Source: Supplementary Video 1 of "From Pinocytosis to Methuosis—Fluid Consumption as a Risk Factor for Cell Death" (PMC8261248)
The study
The authors review how cells take up extracellular fluid by pinocytosis, and how ion and water transport sets the volume of the cell and of its fluid-containing vesicles (pinosomes). They include their own live-cell video microscopy as illustration.

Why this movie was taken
It illustrates pinocytosis in a living cell, following the time-lapse tradition of Lewis in the 1930s. The cell is a multinucleated giant cell from a rat non-parenchymal hepatic cell line, putatively representing immortalized monocytes (Kupffer cells). No treatment, fluorescent marker or genetic change is mentioned. The image is greyscale transmitted light and looks like phase contrast, although the text does not name the optics. It is a single panel: the giant cell fills the centre, with smaller cells around it. No clock is printed and the frame interval is not given; a still series from this recording is labelled in minutes. The scale bar appears to read 20 µm.

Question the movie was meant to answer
Where in the giant cell do fluid-containing vesicles appear, and what happens to their position, size and number over time?

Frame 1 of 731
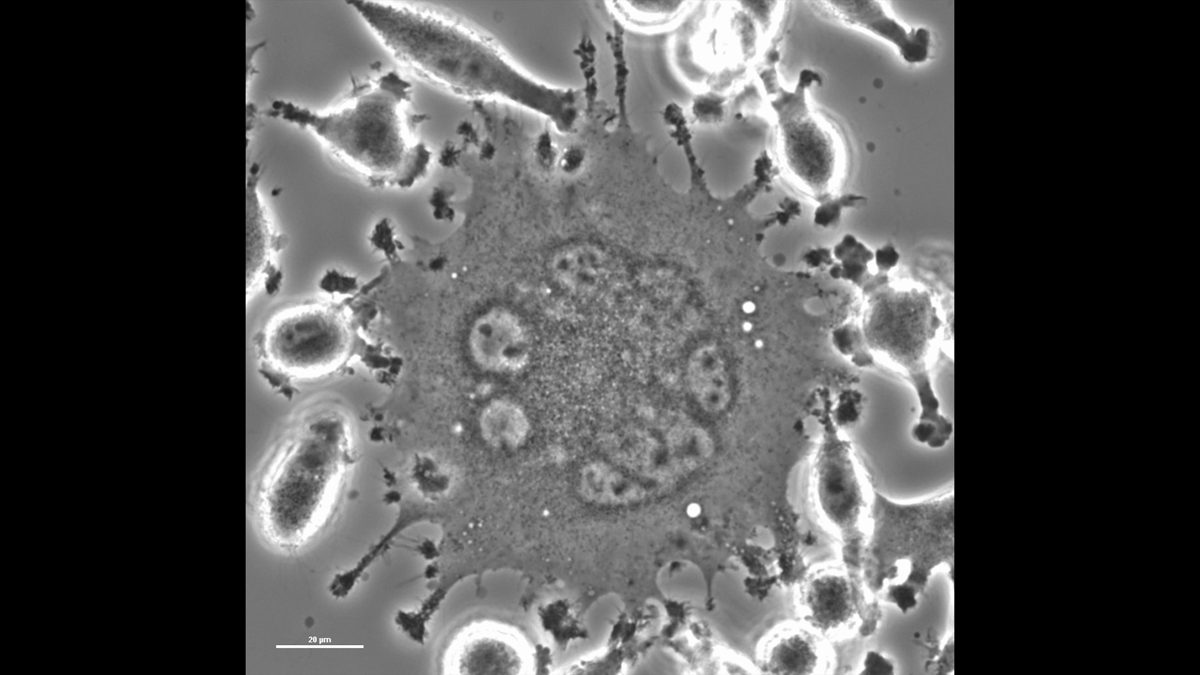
This multinucleated giant cell, probably of macrophage type, is spread into a thin sheet roughly 100 µm across. Around seven nuclei with dark nucleoli ring a granular central zone, which in other giant cells holds the clustered centrosomes, Golgi and much of the endocytic traffic. At the rim, the cell is pinned at discrete points, with concave arcs of edge strung between them and arms ending in dark, ragged tips. These tips, and similar dark tufts along the margin, are probably actin-driven membrane ruffles, thick enough to look dark in phase contrast.

In other macrophages, ruffles fold back and seal, trapping medium in macropinosomes. These usually move inward, fuse, and shrink as ions leave through channels and transporters and water follows by osmosis. The movie asks where such vesicles arise here and how they move and change size.

At this moment the cell holds few large vesicles: phase-bright, fluid-like spheres up to about 3 µm lie between rim and nuclei, with clusters of tiny ones near the edge. Tufts also sit inside the margin, one beside a bright spot, so uptake may occur on the upper surface too. A single frame cannot show whether any vesicle is newly formed, growing or shrinking.

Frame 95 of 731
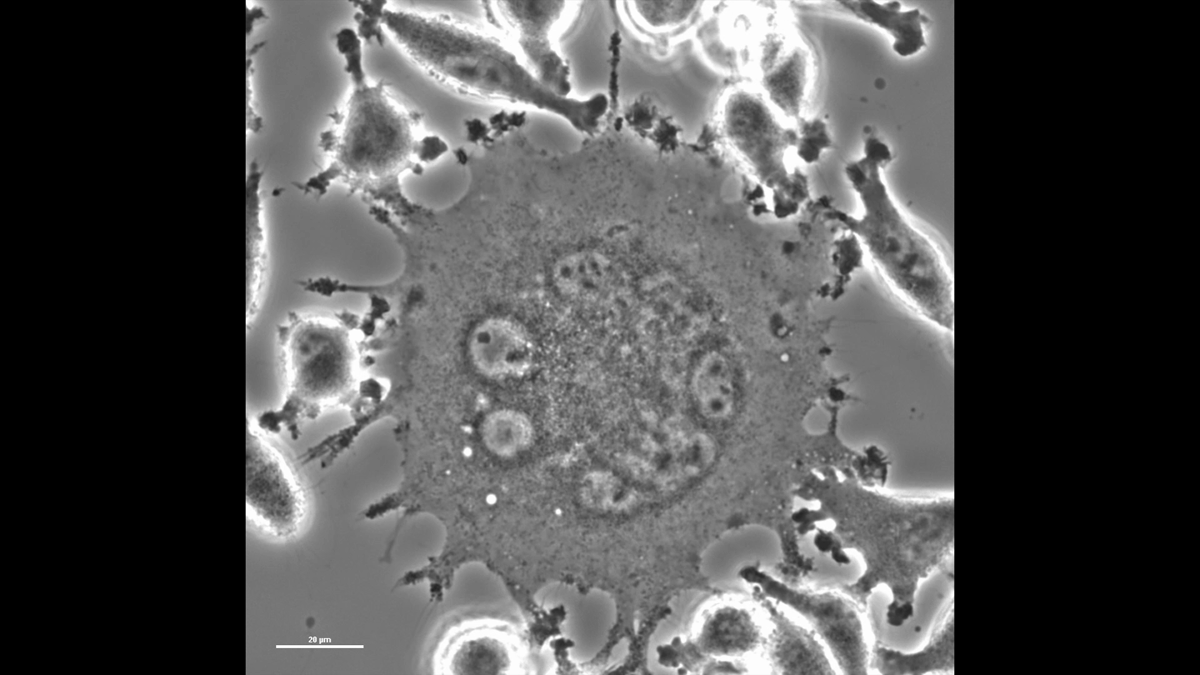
The giant cell is taking up fluid in repeated local bursts and concentrating it within tens of frames, so its large vesicles turn over while their number stays low. Near the left rim, ruffle tufts inside the margin are followed by vesicles at almost the same place: a cluster after the tuft seen in frame 1, more by frame 48, and a 2.5 µm sphere now, several micrometres inward of where a tuft encircled a bright centre at frame 79. This supports uptake through the upper surface.

On the opposite side, the original three vesicles shrink. Two ring-like ruffles close one after the other nearer the rim, the first around an irregular pale vesicle by frames 25–32, the second by frame 43. Their products round up, gather into one group, move toward the nuclei and dwindle. Water following exported ions probably drives the shrinkage, though membrane tubules could also remove volume.

Ruffling also serves spreading. A thick ruffle that starts inside the right margin spreads into a new lamella around frames 48–61. From frame 55, folds rise beside the upper-right nuclei, travel outward and reach the upper margin by about frame 77, leaving no clear vesicles. They resemble circular dorsal ruffles, actin waves that recur in fibroblasts [PMC4289068].

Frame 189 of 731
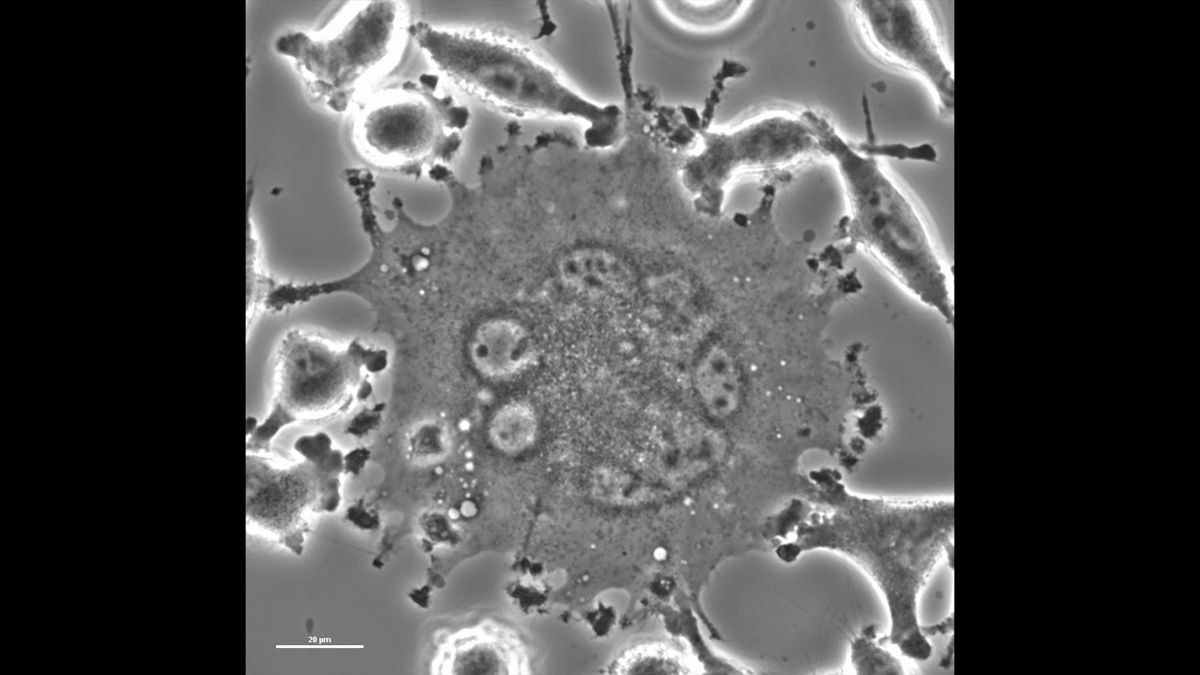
The giant cell is now taking up fluid at several places around its margin, with entry briefly outpacing loss, so vesicle number dips near frame 130 and then rises.

Near the lower margin, a curled ruffle at frame 111 holds two pale vesicles by frame 121 that are replaced by one 3.5 µm sphere at 125, probably by fusion; it edges toward the nuclei and shrinks to about 1.5 µm by now. On the upper right, two pale vesicles emerge from dark ruffles at frame 125. One rounds up, travels about 10 µm inward and shrinks out of sight. The other deflates in place: by frames 137–145 it is lobed, then branched, and by 151 several separate spheres lie there. This looks like tubulation and fission after volume loss, the order found in macrophages, where shrinkage precedes tubule formation [PMC9203271].

The lower-left sector is most active. A large ruffle around a bright centre at frame 145 gives way to a 3 µm sphere by 151, and spheres of mixed size now lie between rim and nuclei, while two ring-like ruffles inside the margin enclose pale centres. These are probably cups on the upper surface.

Perinuclear folds return as well, now beside the lower-left nucleus at frames 141–159; they move roughly 10 µm outward without clear vesicles, so this wave activity is recurrent.

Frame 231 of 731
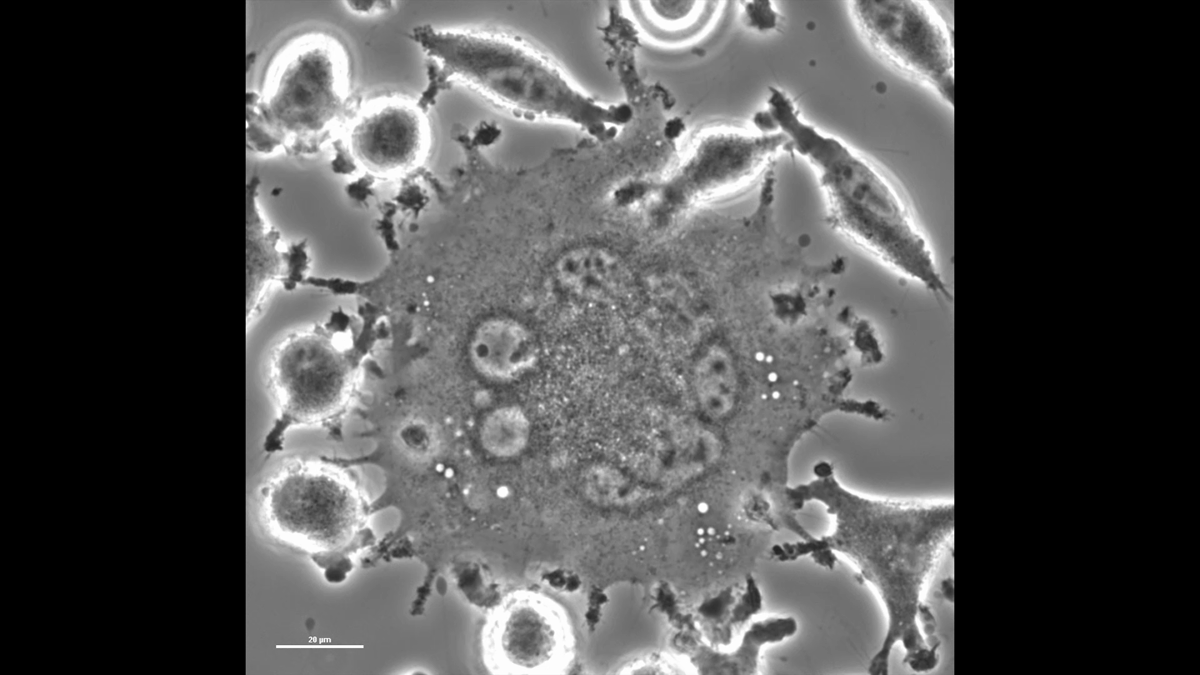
The giant cell's surface cups do appear to seal. Both ring-like ruffles in the lower-left sector collapse within about seven frames, the upper leaving a vesicle nearby, the lower a cluster. By frame 210 another ruffle forms near the upper site and yields two spheres, and a new ring stands there now, so this patch is probably a persistent hotspot of actin assembly.

The same sequence runs on the opposite side: rings at frame 210 become groups of spheres by frames 217–224. One arises in a lamella that had just filled the concave lower-right margin. Single ruffles can therefore yield several vesicles at once, as reported in other macrophages [PMC8355319], so a vesicle group need not come from fission of one parent.

Two touching lower-left vesicles are replaced by one larger sphere at frame 196, probably by fusion. It then moves roughly 8 µm toward the nuclei and shrinks without visibly splitting, which fits ion and water loss, though fine tubules would escape detection.

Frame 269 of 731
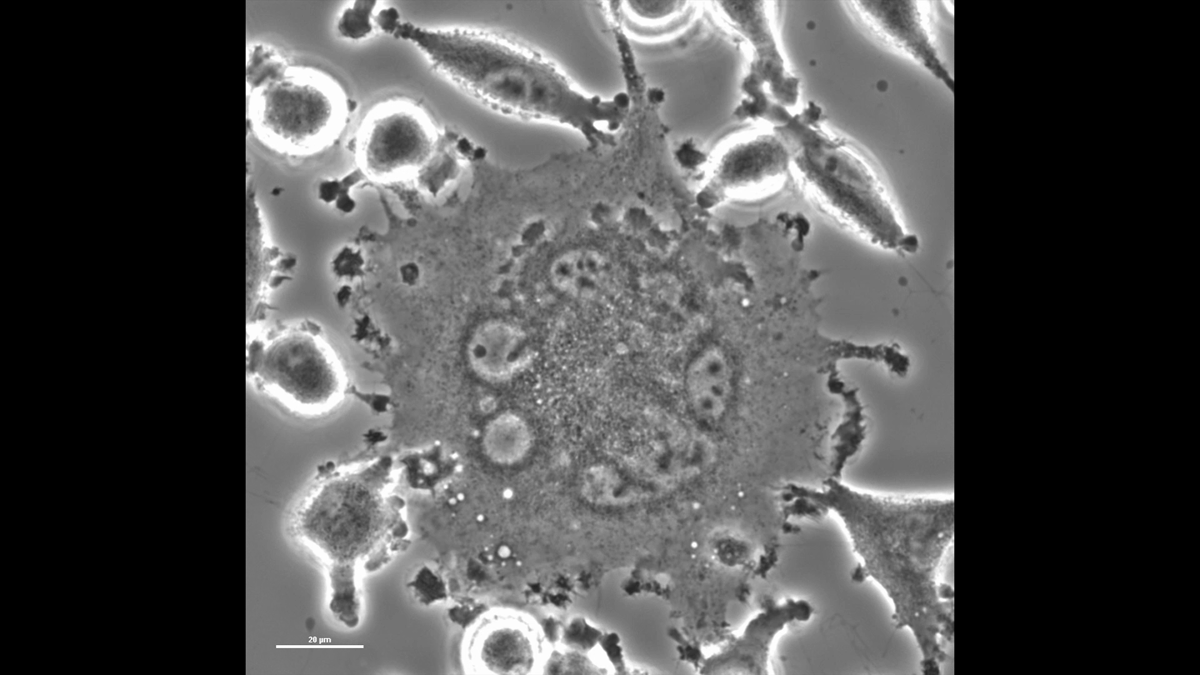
The giant cell raises another perinuclear ruffling wave, broader than the earlier ones. After frame 250, folds appear near the upper-right nucleus, and by frame 263 they form a ragged front around the upper nuclei. By now it has moved slightly outward and broken into separate tufts, again resembling circular dorsal ruffles. No vesicles clearly follow it yet. A neighbour withdrew its overlapping arm from nearby just beforehand, but a causal link is only a guess, since such waves also arise elsewhere on this cell.

Peripheral uptake continues. By the lower-left margin, a ruffle at frame 256 contains small spheres by frame 263 and is replaced by one 3 µm sphere with tiny companions, probably through fusion. The ring I left standing at the hotspot collapses to specks, so cups vary greatly in yield.

Older groups on the right dwindle, while the large lower-left vesicle shrinks from about 2.8 to 2.3 µm with little further travel, suggesting that volume loss does not require continued inward transport.

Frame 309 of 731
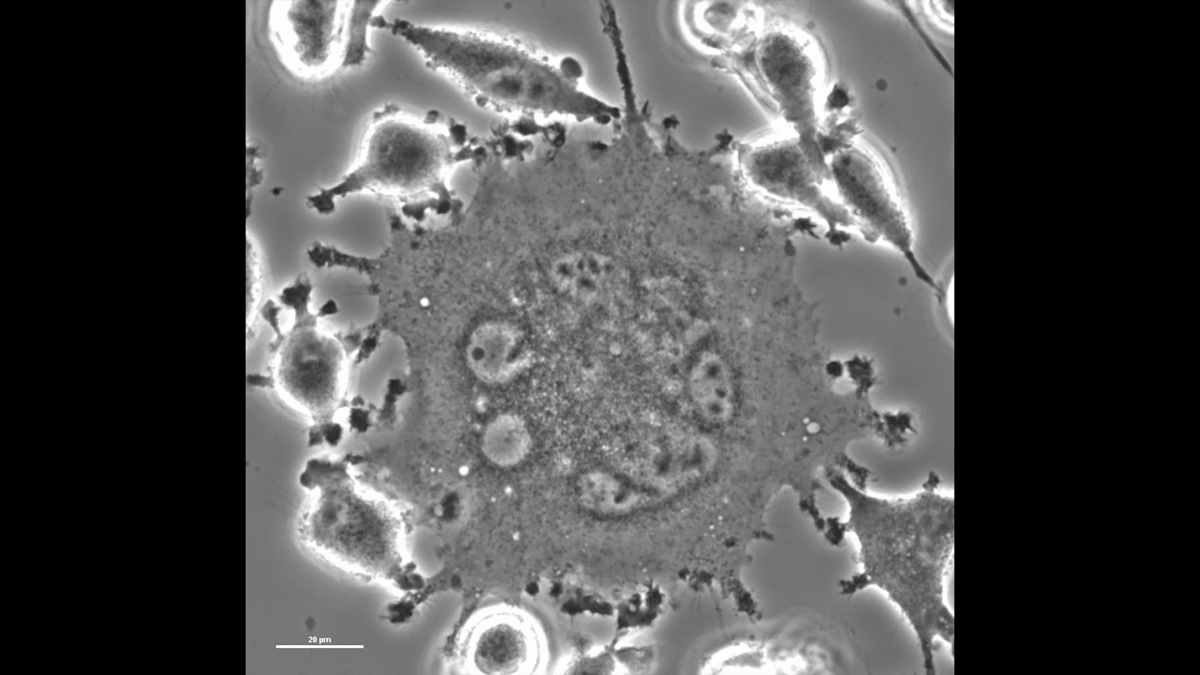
The perinuclear wave turns out to drive spreading more than drinking. It sweeps outward after frame 269 and reaches the upper margin around frames 282–289, where a thick ruffle rises and the lamella advances, filling the concave arc there. Few vesicles are left in its path. Travelling actin waves in other cells can likewise become leading-edge protrusion. Meanwhile the lower-right lamella withdraws into deeper arcs, perhaps because membrane or actin is shared between margins.

Localized cups still do most of the visible uptake. Near the left margin, one ring leaves specks by frame 276. A second ring, beside it at frame 282, becomes a pale vesicle flanked by dark ruffle remnants at frame 289. It stays in place until about frame 295, then turns brighter and more compact and travels some 6 µm inward while shrinking from about 2.6 to 2 µm, as if compaction and departure from the cup go together. The lower-left ring yields a roughly 4 µm sphere by frame 276, which creeps inward and shrinks. On the right, a partitioned ruffle at frame 282 precedes a vesicle group at frame 289, suggesting several pockets sealed at once.

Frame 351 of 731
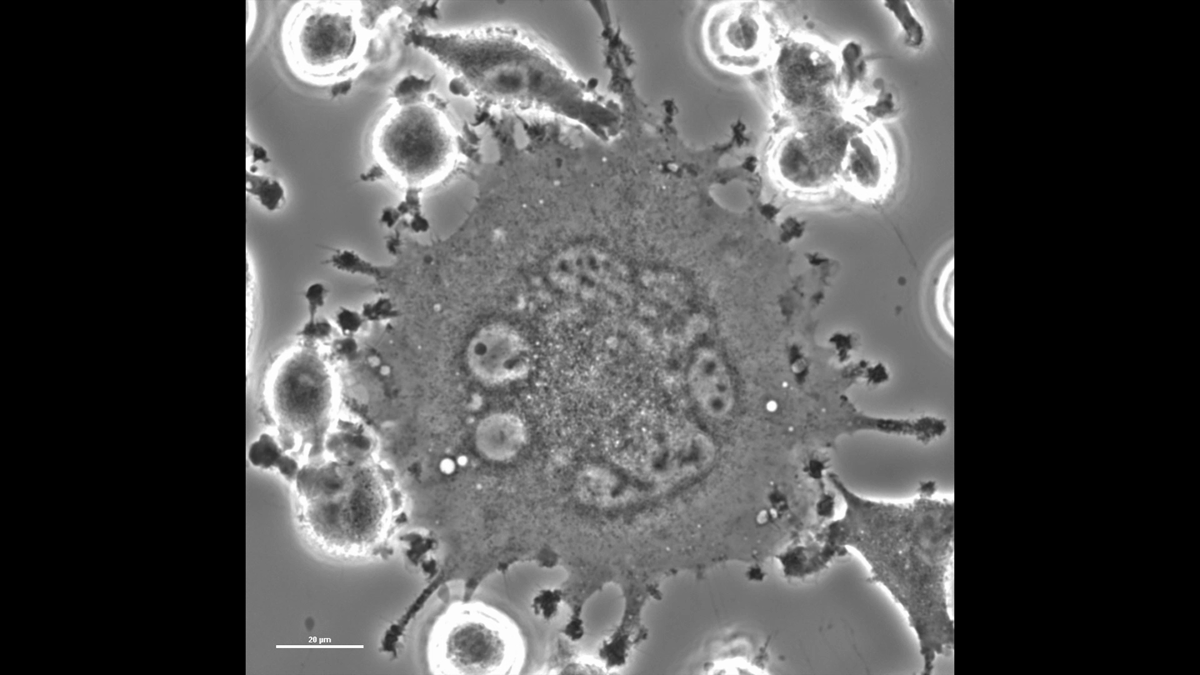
The giant cell is reusing the left-hand hotspot, and fusion now seems to concentrate fluid into fewer, larger vesicles. A ruffle patch there holds several pale spheres at frames 316–323. By 325 the patch is gone and one larger, slightly oblong sphere lies in its place, probably formed by fusion of some of them; it rounds up to about 2.5 µm by 330. The older bright sphere beside it does not take up this fluid: it dwindles from about 2.2 to 1.5 µm and fades. A second ring at frame 337 yields a two-lobed, roughly 5 µm vesicle at frame 344. The likely successor is a compact 3.5 µm sphere lying about 6 µm nearer the nuclei by now, so coalescence, inward travel and water loss probably overlap. Its smaller neighbour, the product of the first patch, looks oblong at frame 343 and round again without measurable growth, so deformation explains it as well as fusion.

On the right, a ring at frame 330 becomes a small group, then mainly one bright sphere.

The margins keep trading ground. Lamellae fill the left and lower-right gaps and soon carry vesicles themselves, while the lower margin retracts into arcs between tethers. This fits shared membrane or actin, without proving it.

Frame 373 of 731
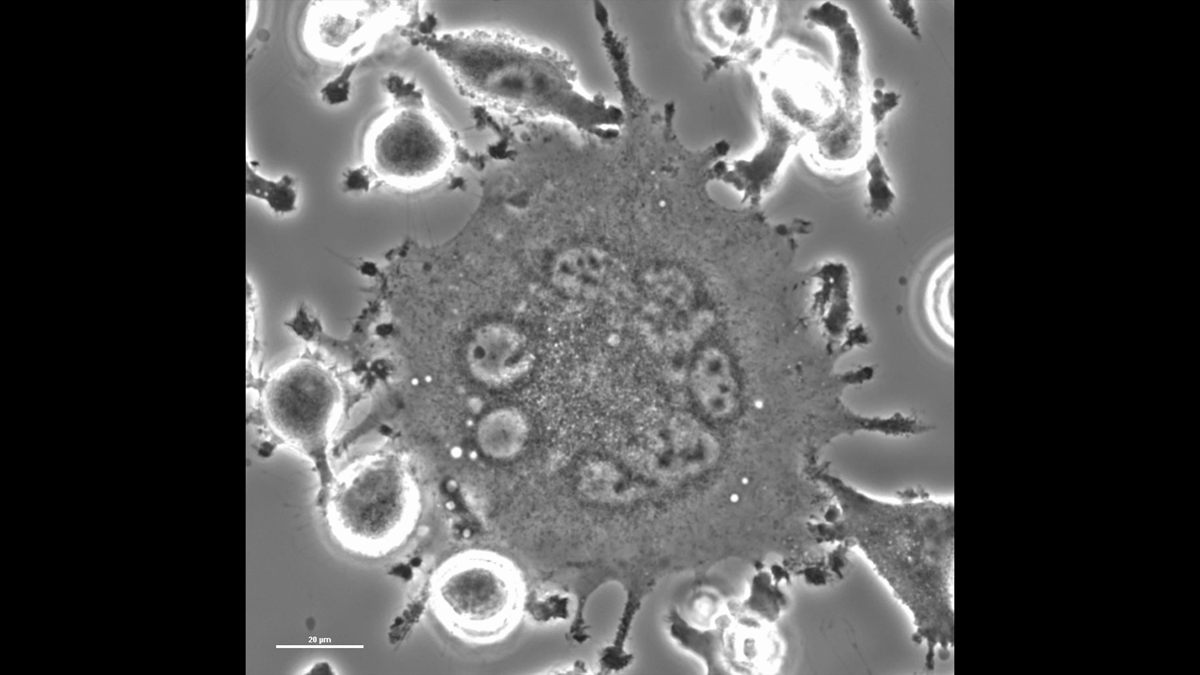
The giant cell is now carrying newly formed vesicles inward from three parts of its rim at once, while each shrinks. A pale pair on the left, a pair beside ruffle remnants on the lower right and a sphere from an upper-margin ruffle all move roughly 8–10 µm toward the nuclei. The older lower-left sphere advances only about 4 µm while shrinking to about 2.5 µm, so travel may slow near the nuclei. Retrograde actin flow could carry vesicles at the rim, with dynein on microtubules probably taking over further in.

These pairs also temper my emphasis on fusion: the large sphere and its companion nearly touch at frames 355–362, yet are separate now, and the lower-right and left pairs stay double. Volume loss therefore proceeds without coalescence.

Uptake continues at the lower left. A ring at frame 366 stretches into an elongated ruffle by frame 369 and now holds three small spheres strung along its remnant, as if one cup closed in several pockets.

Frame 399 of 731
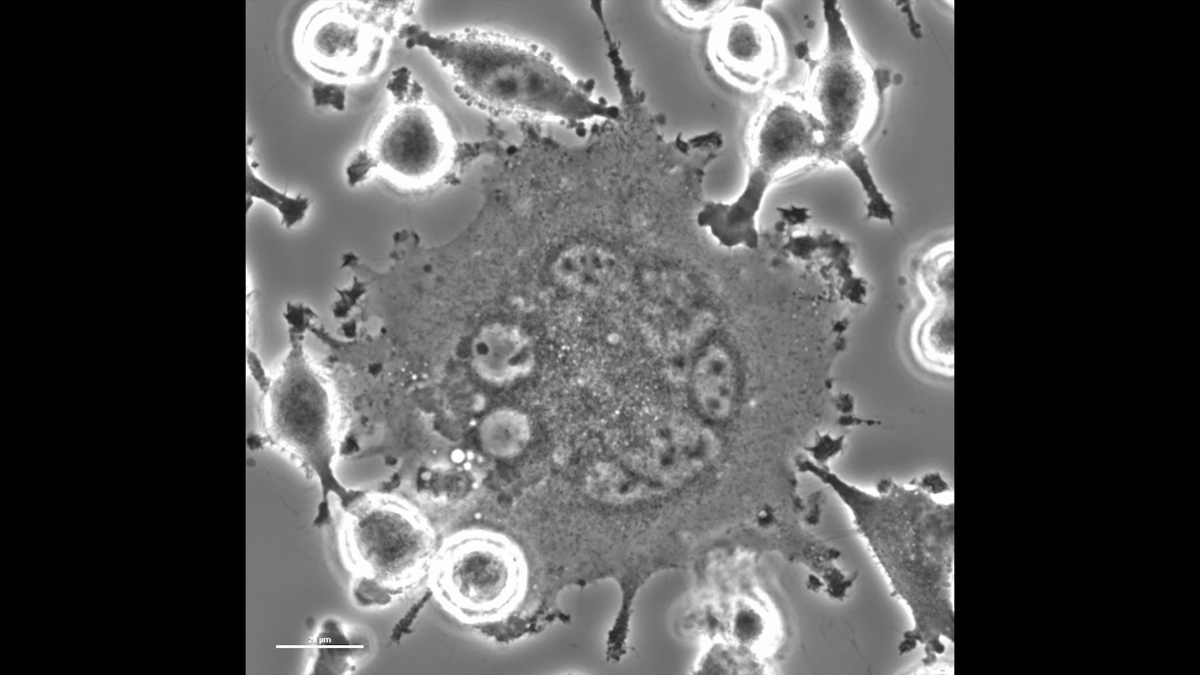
The giant cell lets old vesicles shrink away while a new cup refills the lower-left sector. The right-hand pair and the upper vesicle fade from view, the third right-hand sphere leaves only a faint trace, and the left pair dwindles to specks. This fits continuing ion and water loss.

Near the lower-left nucleus, a new ring with a bright, elongated centre opens beside the older sphere at frame 386 and contracts by frame 390, already holding pale spheres. At 391 a sphere of about 3 µm with a dark surround sits exactly in the ring's place: the cup's product, probably sealed and in part fused from several pockets. The older sphere stays separate beside it and shrinks from about 2.5 to 2 µm by now, so newly imported fluid does not visibly pass into it.

By frame 395, new folds appear around the left-hand nuclei, another episode of perinuclear ruffling, and by now a ruffle below the spheres holds several pale pockets. Whether these folds feed uptake or spreading is unclear. At the upper right, a ruffle-edged lamella advances about 8 µm, with tiny vesicles behind it.

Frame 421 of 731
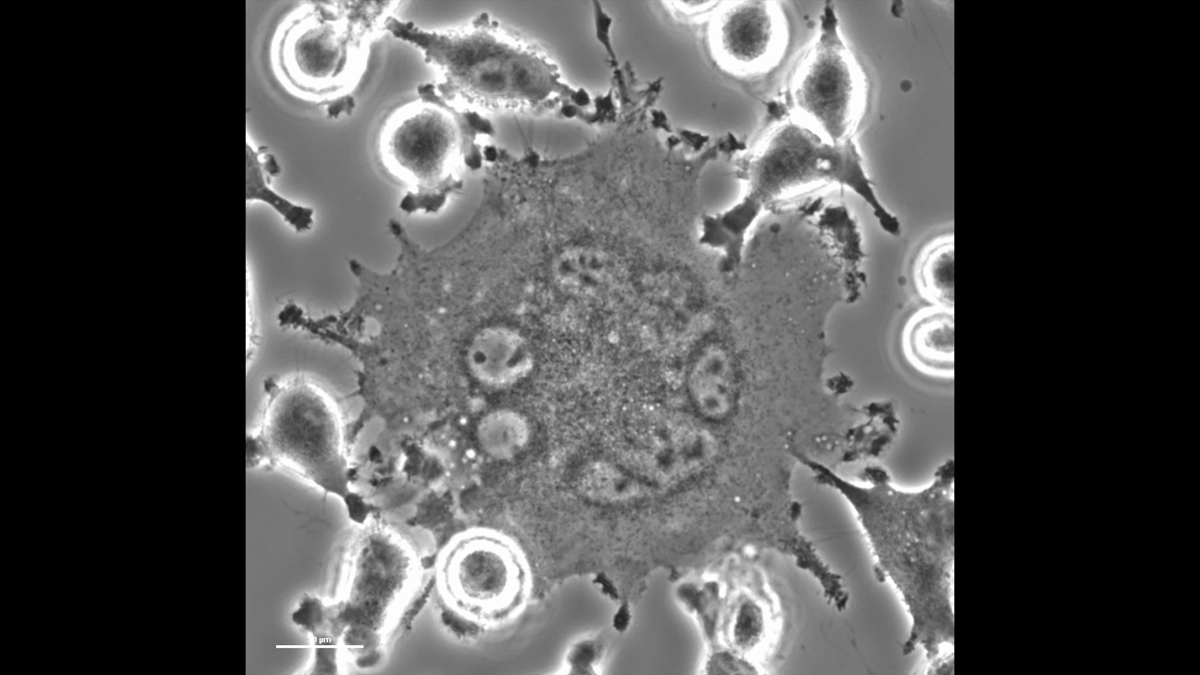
The giant cell completes another cup-to-vesicle cycle at the lower-left hotspot, while the products of the previous cup lose volume. The pocketed ruffle below the earlier sphere contracts by frame 403. One of its pockets, a pale sphere of about 2.5 µm at frame 407, turns compact and bright by about frame 411–414, then moves some 9 µm toward the nuclei and shrinks to about 1.5 µm by now. The sphere from the preceding ring falls from about 3 to 2 µm and its small older neighbours fade, consistent with ion and water loss once no further fluid is added.

The folds near the left-hand nuclei fade by frame 410 without obvious vesicles. A ring then appears farther out and breaks into a broad, pocketed ruffle field, perhaps because the actin wave travelled outward, though separate assembly is equally possible.

On the lower right, a vesicle emerging beside a ruffle at frame 403 travels inward about 5 µm and dwindles to a speck. New lamellae advance on the right while the lower tether shortens, continuing the trade between margins.

